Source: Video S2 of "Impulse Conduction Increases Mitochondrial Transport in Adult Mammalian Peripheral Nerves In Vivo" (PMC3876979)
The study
The authors expose the saphenous nerve, a sensory nerve of the leg, in anaesthetised adult mice, film mitochondria in its axons by confocal microscopy, and compare nerves left at rest with nerves made to conduct impulses electrically or chemically.

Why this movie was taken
It shows the naïve condition. The nerve was exposed in the thigh, de-sheathed and labelled, but had no electrodes and no deliberate stimulation. Red is TMRM, a dye that accumulates in mitochondria that have a membrane potential; it labels mitochondria in axons and also in Schwann cells, so not every red object is necessarily axonal. Axon outlines are not separately marked in this movie. The mouse strain used for this movie is not stated. Single panel; the foot is to the right, so rightward is anterograde (away from the cell body) and leftward is retrograde. 50 frames, 1.97 s apart, clock printed from 0 to 98 s. Scale bar 10 µm.

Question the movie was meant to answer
In axons that are not deliberately stimulated, what do the mitochondria do over about 100 s: do any change position, and if so which ones, and in which direction?

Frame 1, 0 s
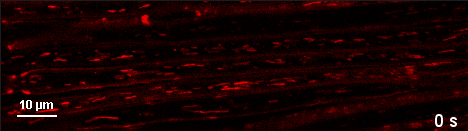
The saphenous nerve carries sensory axons between cell bodies in the dorsal root ganglia and the skin of the leg and foot, with Schwann cells ensheathing them. Mitochondria supply the ATP that powers the Na⁺/K⁺ pump and buffer calcium along these axons. In other neurons, kinesin-1 carries mitochondria along microtubules toward the terminals and dynein carries them back, with Miro and TRAK adaptors linking them to the motors, while anchors such as syntaphilin hold most of them still. This movie asks how that balance stands without deliberate stimulation: which mitochondria travel, and whether toward the foot or the cell body.

At the start, many mitochondria hold a membrane potential, since they have concentrated TMRM well above their surroundings. Most are slender rods a few micrometres long, lying in rows parallel to the nerve, as expected of organelles in narrow axons with lengthwise microtubules. The rows through the middle of the field are probably axonal. The compact, roughly 2 µm bright body in the close-up fits a Schwann cell mitochondrial cluster better than a single axonal mitochondrion, though without axon outlines this is a guess. Faint lengthwise bands may be sheath or out-of-focus dye. One frame cannot separate anchored mitochondria from moving ones, and brightness alone does not reveal which will travel.

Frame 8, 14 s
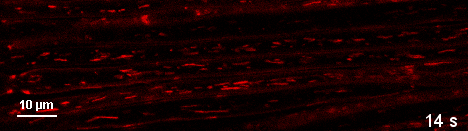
The axons hold most of their mitochondria still for these 14 s while a small mobile group already travels in both directions. In the sparsely filled axon with the longest rods, a dim speck under 1 µm long covers about 5 µm toward the foot at roughly 0.4 µm/s, passing below a resident rod that does not shift, so tissue drift cannot explain it. That direction and speed suit kinesin-1. In a denser neighbouring axon, several small mitochondria creep 2 to 3.5 µm toward the cell body at 0.1 to 0.25 µm/s, probably drawn by dynein. Another compact mitochondrion moves nearly 2 µm toward the cell body by 6 s, stops, and starts back by 14 s, as if both motors were available to it.

The bright rods keep their positions and spacing and are therefore anchored or paused, perhaps by syntaphilin. They also keep their TMRM, so loss of membrane potential does not explain the stillness. The irregular cluster toward the foot end stays put as well; it extends across the nerve's long axis, so it is probably in a Schwann cell.

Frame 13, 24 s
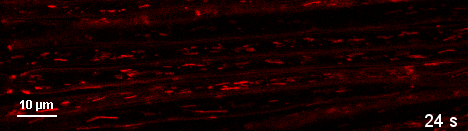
A small mitochondrion that had backed toward the cell body now runs toward the foot. The compact TMRM-positive body crosses a gap in a presumed axonal row and reaches a group of resident rods, covering about 3.5 µm in 10 s and speeding up from about 0.15 to 0.5 µm/s, while nearby rods keep their places. The reversal suggests dynein has given way to kinesin-1, probably through Miro and TRAK on the same organelle. It is one of several: in the axon with the longest rods, one speck goes on toward the foot at about 0.5 µm/s and another, at rest until about 12 s, sets off the same way. In the denser axon several keep creeping toward the cell body, about 2 µm each. The bright residents stay still, so motility is selective even among polarised neighbours.

The presumed Schwann cell body loses much of its TMRM signal within about 4 s and stays dim, while surrounding mitochondria stay bright, which argues against general bleaching. Local depolarisation could release the dye. However, a small axis-aligned body elsewhere vanishes at 14–16 s and others brighten within the same few seconds, so a slight focal shift would explain it equally well.

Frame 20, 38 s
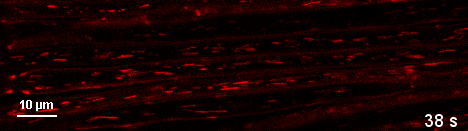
The first anterograde traveller docks: by 26 s it lies beside two resident rods and stays there to 38 s. A separate small mitochondrion leaves the same group, moving about 3 µm farther toward the foot between 26 and 37 s at roughly 0.3 µm/s, so the site neither holds nor blocks everything that enters it. Traffic continues elsewhere. In the axon with the longest rods, two specks travel 5 to 6 µm toward the foot at about 0.4 to 0.5 µm/s, which fits kinesin-driven runs. In the denser axon four small mitochondria slip about 3 µm each toward the cell body at 0.2 µm/s, probably by dynein with frequent pauses. The larger rods between them keep their order and spacing, consistent with tethering.

TMRM also changes in place. In the close-up a rod about 2 µm long fades to background between about 24 and 30 s while rods a few micrometres away stay steady, and a compact spot becomes a short oblique streak within about 2 s. Local loss of potential, turning of the organelle, or small shifts in depth could each do this, but there is no general depolarisation.

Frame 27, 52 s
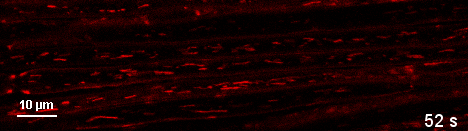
Transport continues past stationary residents. In the row where the first traveller docked, another small mitochondrion farther toward the foot covers about 5 µm in 12 s, near 0.4 µm/s, and stops beside resident rods by about 50 s. In the axon with the longest rods, a dim traveller advances about 5 µm toward the foot, and from about 46 s a new one sets off the same way at roughly 0.5 µm/s. These speeds suit kinesin-1. The denser axon still sends several toward the cell body, the farthest by about 4 µm at 0.3 µm/s. Large rods keep their positions, so the mobile pool remains small and mostly compact.

A change of state stands out too. A body about 2 µm long, which had only become visible at 14–18 s, loses nearly all its TMRM signal between 40 and 42 s and has not recovered by 52 s. No matching body appears farther along, and mitochondria a few micrometres away stay bright, so transport and general bleaching are poor explanations. It may have depolarised abruptly, perhaps by opening its permeability transition pore, though a slip out of focus remains possible.

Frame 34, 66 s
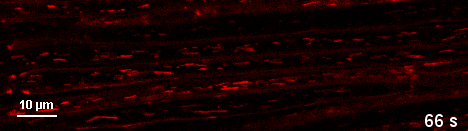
Three small mitochondria now run toward the foot one behind another in the axon with the longest rods, each covering about 5 to 7 µm in these 14 s at 0.4 to 0.55 µm/s. They pass a stationary rod that neither moves with them nor stops them. Such steady, one-way progress fits kinesin-1 on well-aligned microtubules. Traffic in the denser axon is mixed: one mitochondrion moves about 3.5 µm toward the cell body while another starts toward the foot. In another row, a small mitochondrion creeping toward the foot past a long rod reverses at about 61 s and moves back about 2 µm by 66 s, which suggests that kinesin and dynein share the same cargo. Most bright rods still hold their positions, as tethered residents would.

TMRM signal changes in place as well. A compact body about 1 µm long stays bright until 62 s, then almost vanishes by 64 s. At about the same time a short rod reappears where one faded at 24–30 s, and another body returned at 56–58 s after being lost at 14–16 s. Recovery in the same place suits reversible depolarisation, but opposite changes within seconds in different rows also suit slight shifts in depth.

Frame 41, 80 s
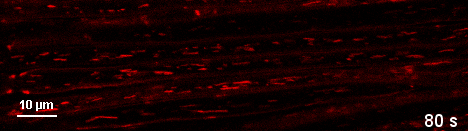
The three travellers in the axon with the longest rods keep going toward the foot, another 5 to 7 µm each, so these mitochondria travel for tens of seconds with little pausing. In the denser axon, two advance 3.5 to 4 µm toward the foot at about 0.25 to 0.3 µm/s while another emerges from beside a bright rod and moves about 3 µm toward the cell body, so cargoes cross the same stretch in both directions, presumably on separate microtubules or tracks. The mitochondrion that reversed near 61 s reaches its turning point at about 69 s and creeps toward the foot again, a second switch of direction on one organelle. The bright rods between them, and the cluster lying across the nerve's axis, stay put; long-lasting anchoring fits them, although the movie cannot identify the tether.

A resident about 2 µm long loses most of its TMRM signal at 66–68 s and a second in the same axon fades at 64–70 s, while a third body comes into view at 64–66 s and persists. Local changes of potential or of depth could both do this. Most residents stay polarised, so widespread loss of potential cannot explain their stillness.

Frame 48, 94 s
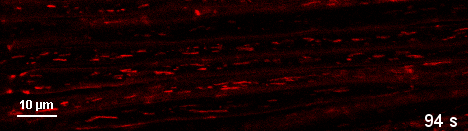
Two small mitochondria move clearly toward the cell body against a continuing stream toward the foot. One, in the crowded row of long rods, pauses near 78 s and then covers about 3.5 µm by 92 s, slowing from roughly 0.6 to 0.25 µm/s or less. Another, in the denser mixed axon, goes on with a run it began by 73 s, advances nearly 3 µm, passes alongside a stationary speck and halts just beyond it at about 93 s. In axons microtubule plus ends face the terminals, so dynein is the likely motor; the slowing could reflect motor disengagement, opposing kinesin or a tether. Neighbouring rods do not shift, which excludes tissue drift.

In the axon with the longest rods the three anterograde travellers advance another 4 to 6 µm, and two more in the mixed axon move 3 to 4 µm toward the foot. Nearly all the bright rods stay in place.

The body that lost its TMRM at 40–42 s reappears at 88–90 s in the same place, about as bright as before, beside a small neighbour that never faded. That fits recovery of potential, though a return into focus would look the same.

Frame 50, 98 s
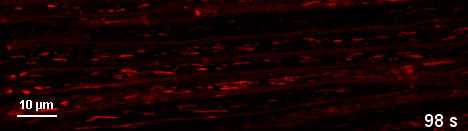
The axon with the longest rods brings one of its small cargoes up to a resident. A faint pair of TMRM-positive specks, perhaps two small mitochondria or one bent one, crosses the last of a dark gap and reaches the near end of a stationary rod by 98 s, covering about 2.5 µm in 4 s. This is the end of a run followed since about 54 s, some 21 µm at an average 0.5 µm/s, so it is clear anterograde transport, probably by kinesin-1; whether it stops at the rod is unseen. A second traveller in the same axon has covered nearly 30 µm since about 46 s. The retrograde mitochondrion that halted just past a speck stays there.

Over these 98 s, then, the axons keep most polarised mitochondria in place and move a compact minority: about twenty or more runs toward the foot and about six toward the cell body, nearly all the latter in one axon. That leans anterograde, as in other imaging of control saphenous axons, where median counts were 14 anterograde to 3 retrograde (PMC6160719). Being undriven by electrodes does not mean the axons were silent.

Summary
Saphenous sensory axons need mitochondria along their length for ATP and calcium buffering. In other neurons, kinesin-1 and dynein move mitochondria along microtubules, and tethers hold most still. Here, from 0 to 98 s, most bright TMRM-positive rods in presumed axonal rows kept their order and spacing. Most kept their dye, so general depolarisation does not explain the stillness; tethering or disengaged motors probably does.

A compact minority travelled throughout. In the axon with the longest rods, dim specks about 1 µm long ran toward the foot at about 0.3 to 0.55 µm/s, two of them for more than 20 µm. In a denser axon, mitochondria crept both ways at about 0.2 µm/s, some for about 20 µm. One mitochondrion backed up, turned at about 6–10 s, ran 3.5 µm toward the foot and docked beside rods by 26 s; another reversed twice, at about 61 and 69 s. Neighbours stayed put, so tissue drift cannot explain these runs. Several bodies lost or gained TMRM abruptly in place, and some came back after about 40–48 s; focus shifts could mimic this.

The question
Answered for this field. Without deliberate stimulation, most mitochondria stay in place for about 100 s, and a minority of small ones move in both directions in every interval. I count about twenty or more runs toward the foot and about six toward the cell body, five of those six in one axon. The lean is anterograde, as in other control saphenous axons (median 14 anterograde to 3 retrograde, PMC6160719), but one field cannot set a rate. Counts are approximate because travellers vanish among residents; axonal identity is inferred from the rows, and one nerve without a stimulated comparison cannot show how impulses affect transport.

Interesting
First, single mitochondria lose TMRM within a few seconds while neighbours stay bright, and some regain it in the same place. This could be reversible depolarisation; in TMRM-loaded mouse myotubes, illumination itself triggers such flickers, and cyclosporin A reduces them (PMC4244163). Confidence is low, because several changes cluster in the same seconds (14–18 and 62–68 s), as a focal shift would cause. Fast z-stacks with a potential-independent mitochondrial label would exclude that; cyclosporin A would test the pore.

Second, nearly all travellers are compact, about 0.5 to 1.5 µm long, while I followed no long rod moving. Small size may ease transport, or long mitochondria may carry more tethers. Confidence is moderate. Tracking length and motility in labelled axons, then altering fission or removing syntaphilin, would test this.

Third, several travellers stop beside residents, while others pass them freely. In zebrafish sensory axons, mitochondria near a stationary one are more likely to pause (PMC6579510). Residents could obstruct, dock or fuse with travellers. Confidence is low to moderate, since rows are crowded. Photoactivating single mitochondria would reveal content sharing, and stops could be compared with randomised resident positions.

